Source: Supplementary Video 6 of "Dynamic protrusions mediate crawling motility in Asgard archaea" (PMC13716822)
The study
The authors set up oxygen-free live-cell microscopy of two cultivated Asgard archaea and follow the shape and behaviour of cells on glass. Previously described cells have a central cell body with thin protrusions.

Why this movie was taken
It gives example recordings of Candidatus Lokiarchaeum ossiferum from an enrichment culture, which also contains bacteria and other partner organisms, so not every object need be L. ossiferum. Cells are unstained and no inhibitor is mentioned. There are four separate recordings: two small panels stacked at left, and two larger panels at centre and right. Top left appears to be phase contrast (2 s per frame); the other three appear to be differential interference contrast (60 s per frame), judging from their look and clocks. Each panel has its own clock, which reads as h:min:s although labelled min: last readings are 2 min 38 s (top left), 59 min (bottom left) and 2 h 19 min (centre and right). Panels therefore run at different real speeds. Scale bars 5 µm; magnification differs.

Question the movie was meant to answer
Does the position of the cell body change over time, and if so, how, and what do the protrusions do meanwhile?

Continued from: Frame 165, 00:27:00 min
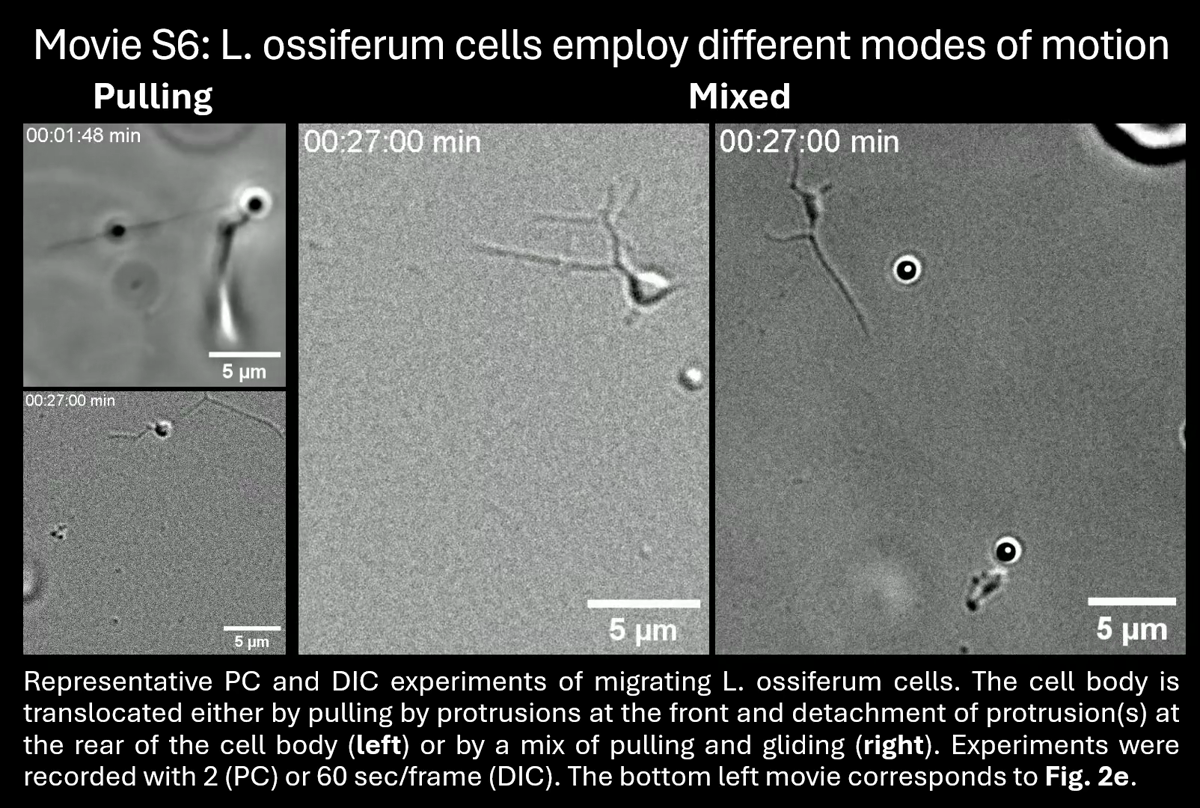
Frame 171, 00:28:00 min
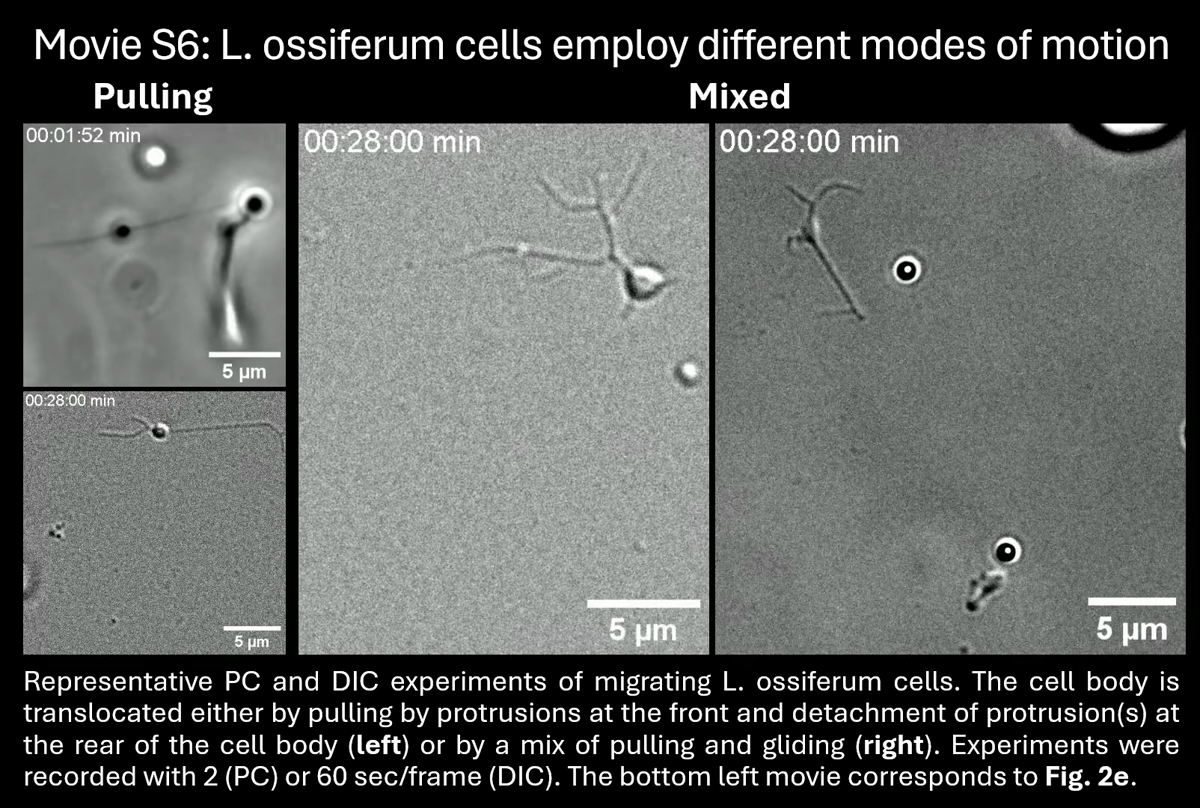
The left DIC cell seems to lose one pulling point, and its tensioned arms settle into the new balance. The fork's upper arm, which had drawn the junction sideways, is no longer visible. The stalk and the other fork arm have dropped about 2.5 µm into a nearly straight line from the body. A taut strand would do this when a sideways tether lets go, though liquid flow could help. The body stays within about 0.3 µm, so the remaining opposite arms probably hold it.

The right-hand cell redistributes its arms without travelling. Its lower process shortens by about 1 µm and gains a side branch near its tip, the upper-left arm and the left branch pull in, and an upper-right twig reaches out in an arc.

The central cell spreads and lengthens its upper tuft while its left arm sprouts a side branch; nearby particles share its slight body shift, so that is drift. The phase-contrast body moves about 0.3 µm toward its inner process, while the outer one bends and restraightens within 4 s.

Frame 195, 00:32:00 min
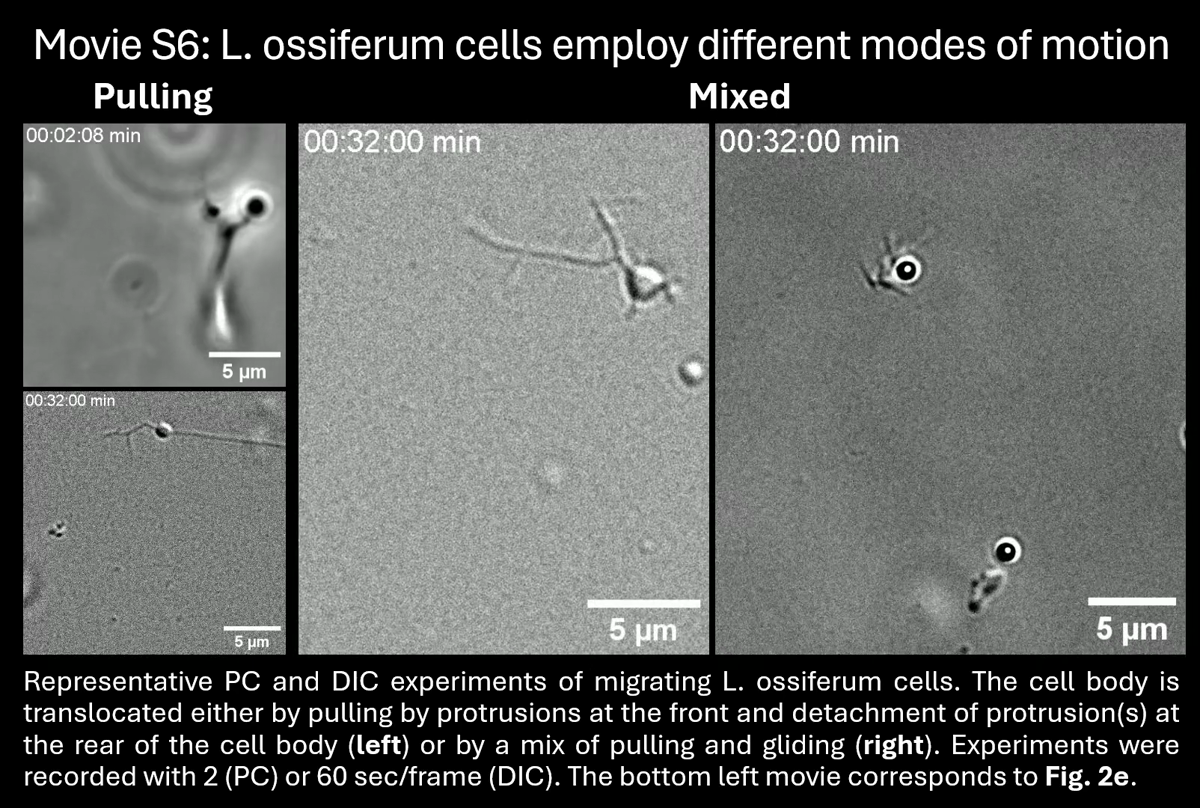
Two cells now relocate along one of their own processes. In the phase-contrast cell, the outer process has probably let go by 1:58: its tip has come in by about 4 µm and swung round, while the body darts toward its inner process. The body covers about 3 µm between 1:56 and 2:00, with a curved strand trailing behind, then slows in uneven steps, about 6 µm in all by 2:06. It stops beside the neighbouring sphere, which stays put. Loss of a rear anchor followed by fast, slowing travel fits elastic recoil of a stretched front process, though the uneven steps leave room for active shortening.

The right-hand cell moves its body about 4.5 µm between 29 and 30 min, almost to where its lower process ended. The tip region hardly advances and the upper arm is drawn along behind, as if the body were reeled in or slid along the process. A thin strand then reaches the fixed sphere, and by 32 min the cell is gathered against it, so the sphere probably served as an anchor.

The central cell prunes its upper tuft while its body stays put. The left DIC body also barely moves, its long fork-side arm nearly straight.

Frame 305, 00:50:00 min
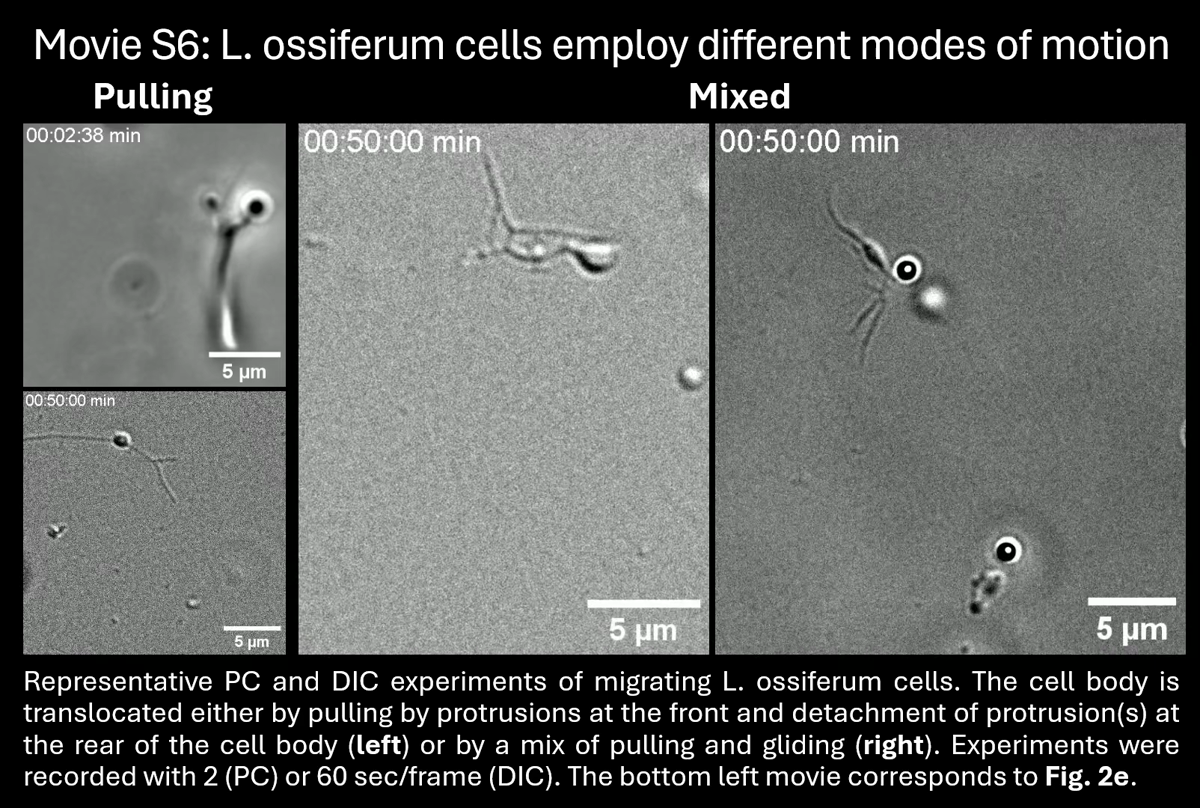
The left DIC cell loses its hold on one side and then steps the other way, the clearest repeat of release followed by movement. Its long fork-side arm runs taut until 38 min while the body stays put. By 40 min that arm is kinked, its end has come into view, and the body has moved only about 1 µm. Between 40 and 41 min the arm's end comes in by about 4.5 µm and the body jumps about 2.4 µm away from it, then stays put until 45 min. A further 1 µm step follows by 46 min, as a short arm on the released side disappears, and the opposite arm lengthens beyond the view. A jump with release fits stored tension, but minute sampling cannot separate recoil from rapid active pulling.

The central cell finally transports its body, about 2 µm between 39 and 40 min, up to the junction of its upper and left arms. The next branch point on the left arm and the tip of the opposite process hardly move, so the body probably glides or is reeled along a fixed arm.

The right-hand cell sends a process about 7 µm outward and becomes a spindle between opposed arms, shifting roughly 2 µm from the sphere. The phase-contrast body barely moves before its recording ends.

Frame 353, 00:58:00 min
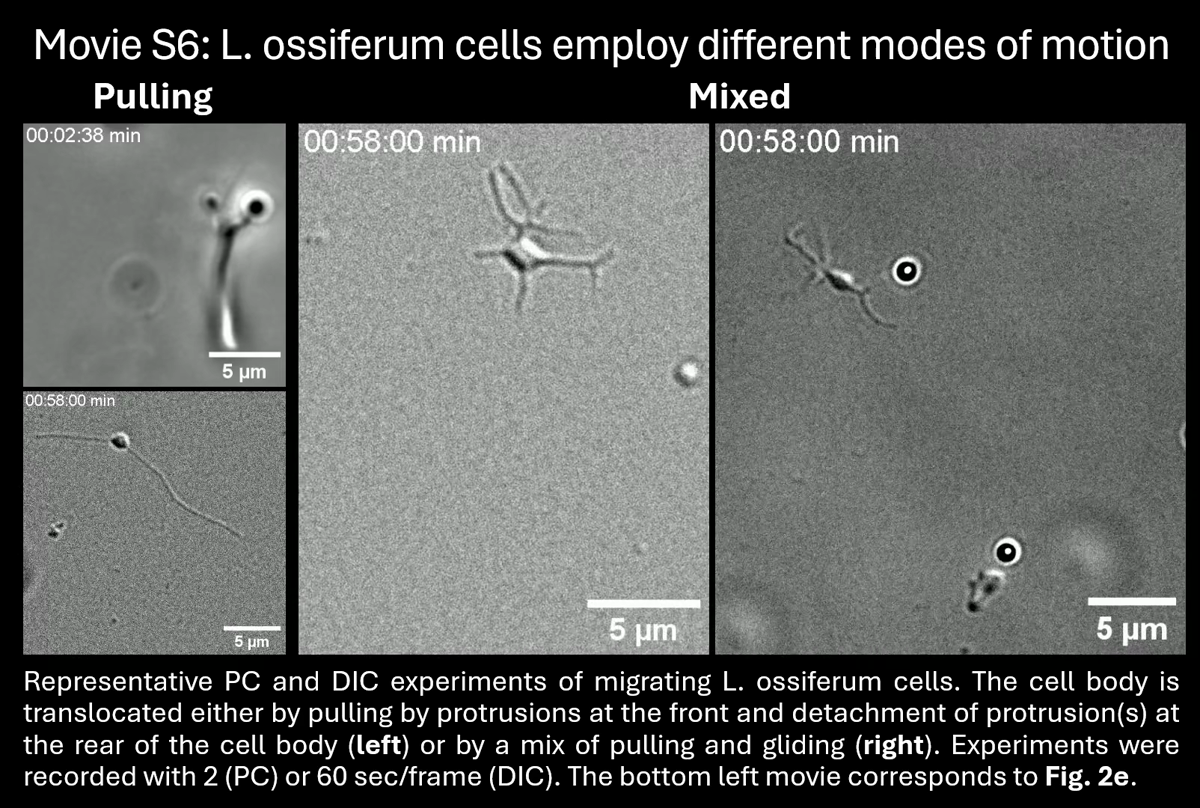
The central cell now moves its body along its own processes, about 3 µm, mostly after 54 min. The arm behind it thins out with its tip nearly fixed, while the arm ahead first reaches further, then shortens from about 6.5 to 2 µm as its tip also comes inward. Body transport between still-extended arms fits pulling by the front arm combined with gliding, since no rear release is needed. The cell ends as a star with a compact body and a new downward process.

The right-hand cell leaves the sphere by roughly 2.5 µm by 55 min, retracting its lower fork into a compact star. It then holds its position and rebuilds as a spindle on a new axis, so repolarising and travelling are separable.

The left DIC cell absorbs its fork's side branch and extends that arm by about 6 µm, while its body stays put. The opposite arm's end appears to come into view, hinting at slight retraction, perhaps early in a change of pull.

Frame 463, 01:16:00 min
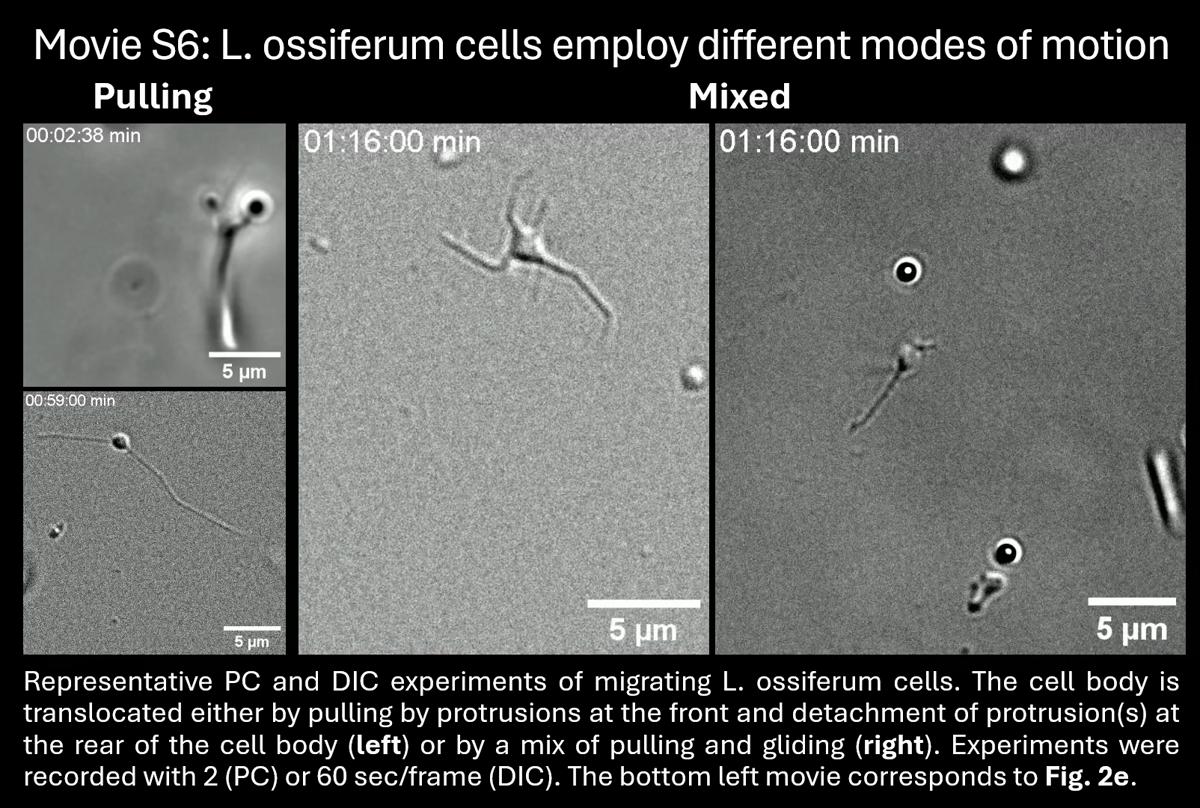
The right-hand cell now travels steadily, about 6 µm past the fixed sphere, by moving along its front process and rebuilding that process ahead of itself. Its body covers roughly 2 µm by 1:01 while the trailing arm keeps its reach. That arm pulls in only afterwards, about 4 µm by 1:04, so rear release followed this step rather than triggering it. By 1:07 the body sits about where its front tip had been at 58 min. Gliding or active pulling explains this better than elastic recoil. The rear then re-forks, and by 1:16 a straight 5 µm process marks a new axis.

The central cell drifts out and back. Its body moves about 1.5 µm toward its right-hand arm by 1:01, then gradually returns while a lower-right arm grows to nearly 7 µm by 1:13 and partly shortens. A long arm therefore need not be pulling; it may simply extend.

Both left-hand recordings have ended, the DIC one at 59 min, so the suspected change of pull there stays untested.

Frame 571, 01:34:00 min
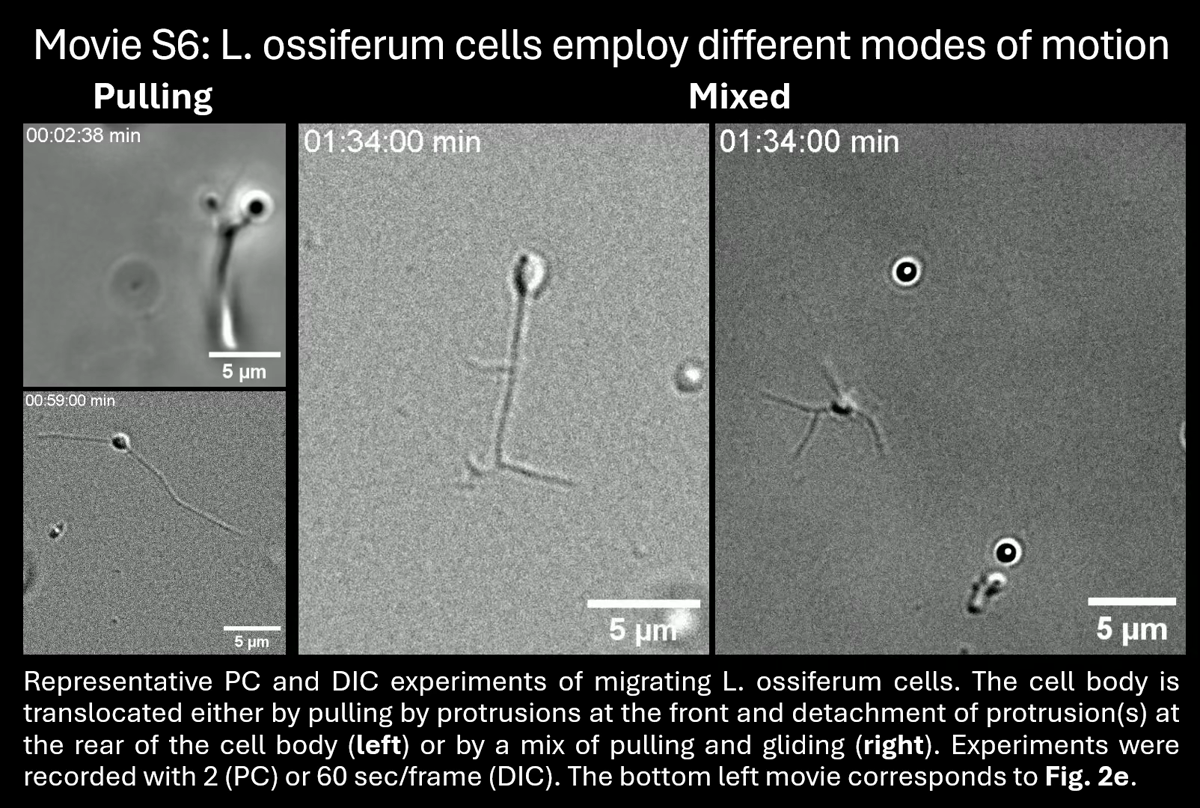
The central cell simplifies from many arms to one long arm, yet this does not launch its body. A straight lower process appears by 1:17 and lengthens while the lower-right arm is still extended, so it is a new arm, not the old one swung round. It spans about 7 µm by 1:19, as the lower-right arm shrinks to a stub, and reaches roughly 9 µm before its end forks. The last long opposing arm, about 5 µm at 1:28, is reduced to a stub by 1:31. By 1:34 the body is rounded, with side branches only along the remaining process. The body creeps just 1.2 µm toward the fork in total, about half of it after 1:28. So the long process probably stored little tension, or the body itself still adheres.

The right-hand cell follows the axis set by its front process. Its body covers roughly 3.5 µm by 1:22, most of it after 1:20, passing the former branch point as the long leading arm disappears; reeling in or gliding both fit. It then nearly stalls, remodels into a compact star, extends a leftward arm, and moves about 1.7 µm downward after 1:31, not along that arm.

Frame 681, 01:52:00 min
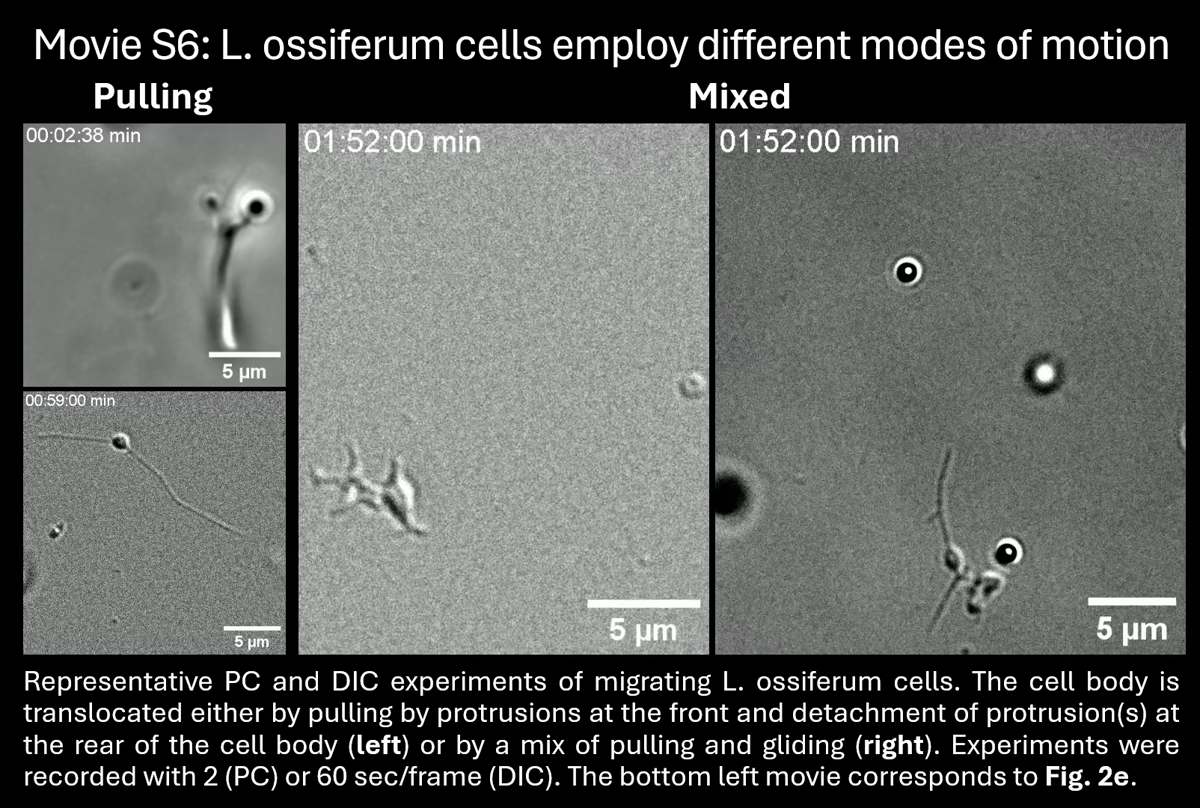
The central cell finally moves its body along the long process, in two bursts with a pause at the fork. By 1:37 the body covers nearly 5 µm, more than 3 µm of it in the first minute, while the fork stays fixed. A process about 5 µm long now trails back to where the body had been, so the lengths ahead and behind still add up to roughly 8.5 µm. That fits a body gliding along an anchored strand, or pulled forward while spinning out a rear tether, and makes my suggestion that the body had been adhering more likely. It reaches the fork by 1:40 and nearly stops until 1:49 as the left arm extends and branches and the right arm disappears. Between 1:49 and 1:52 it moves another 5 µm to the new junction, and the cell becomes compact.

The right-hand cell first extends its left arm to about 6.5 µm without following it. By 1:42 a downward process replaces that arm, and the body then travels about 11 µm, fastest after 1:46, stopping beside the fixed clump next to the lower sphere. Passive drift may contribute, but its path follows its leading processes.

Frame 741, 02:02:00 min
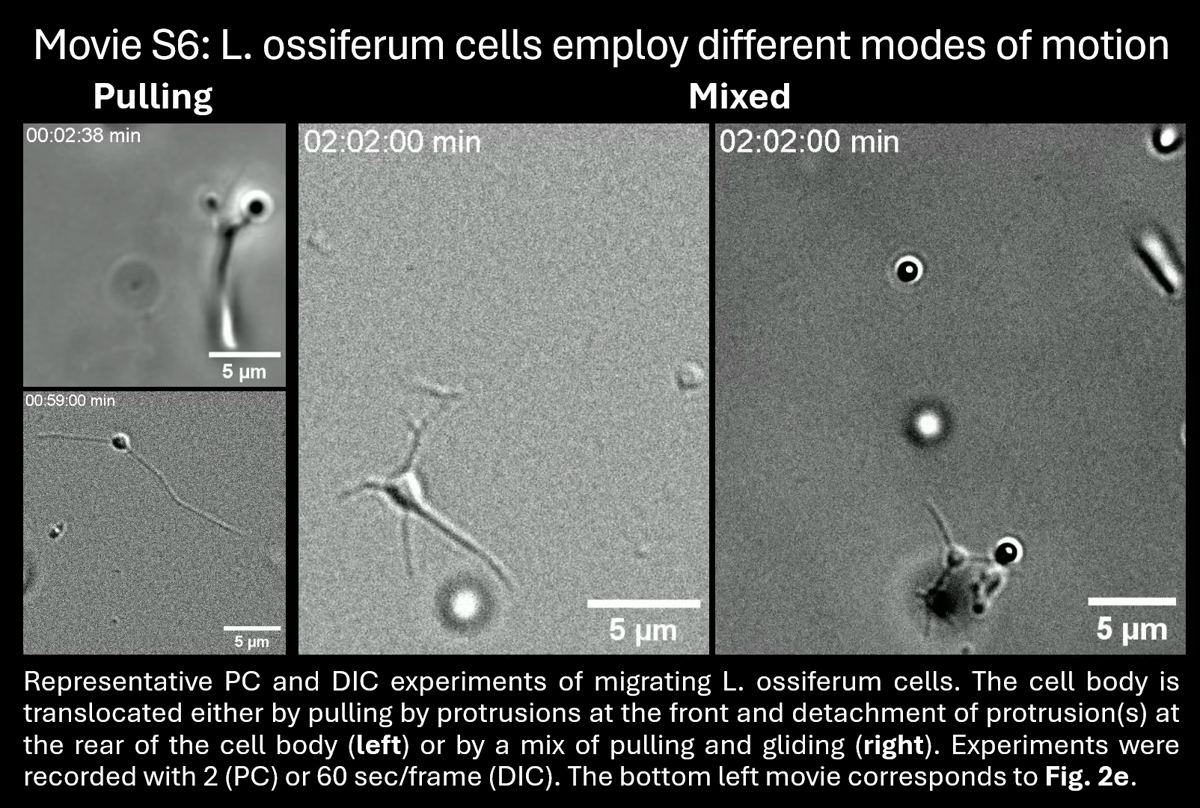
Both cells rebuild their protrusions around bodies that end about where they started, so the burst of transport has given way to repolarisation. The central cell first rounds up with its left branches intact, then becomes a short-armed star by 1:57. An upper arm reaches out by 1:58 and a straight lower-right arm by 2:00, the latter growing to about 6 µm while the left side shrinks. The body stays within roughly 0.5–1 µm, so arm growth on several sides could balance the pull, or the long arm may simply not be pulling yet.

The right-hand cell keeps its 6 µm trailing arm until 1:53. By 1:55 the arm is gone and the body has shifted about 2 µm into the fixed clump beside the sphere, fitting rear release or retraction, though their order is unresolved. It separates by 1:58, and strands then bridge back toward clump and sphere, probably as new anchors. An out-of-focus particle hides its lower part at 2:02.

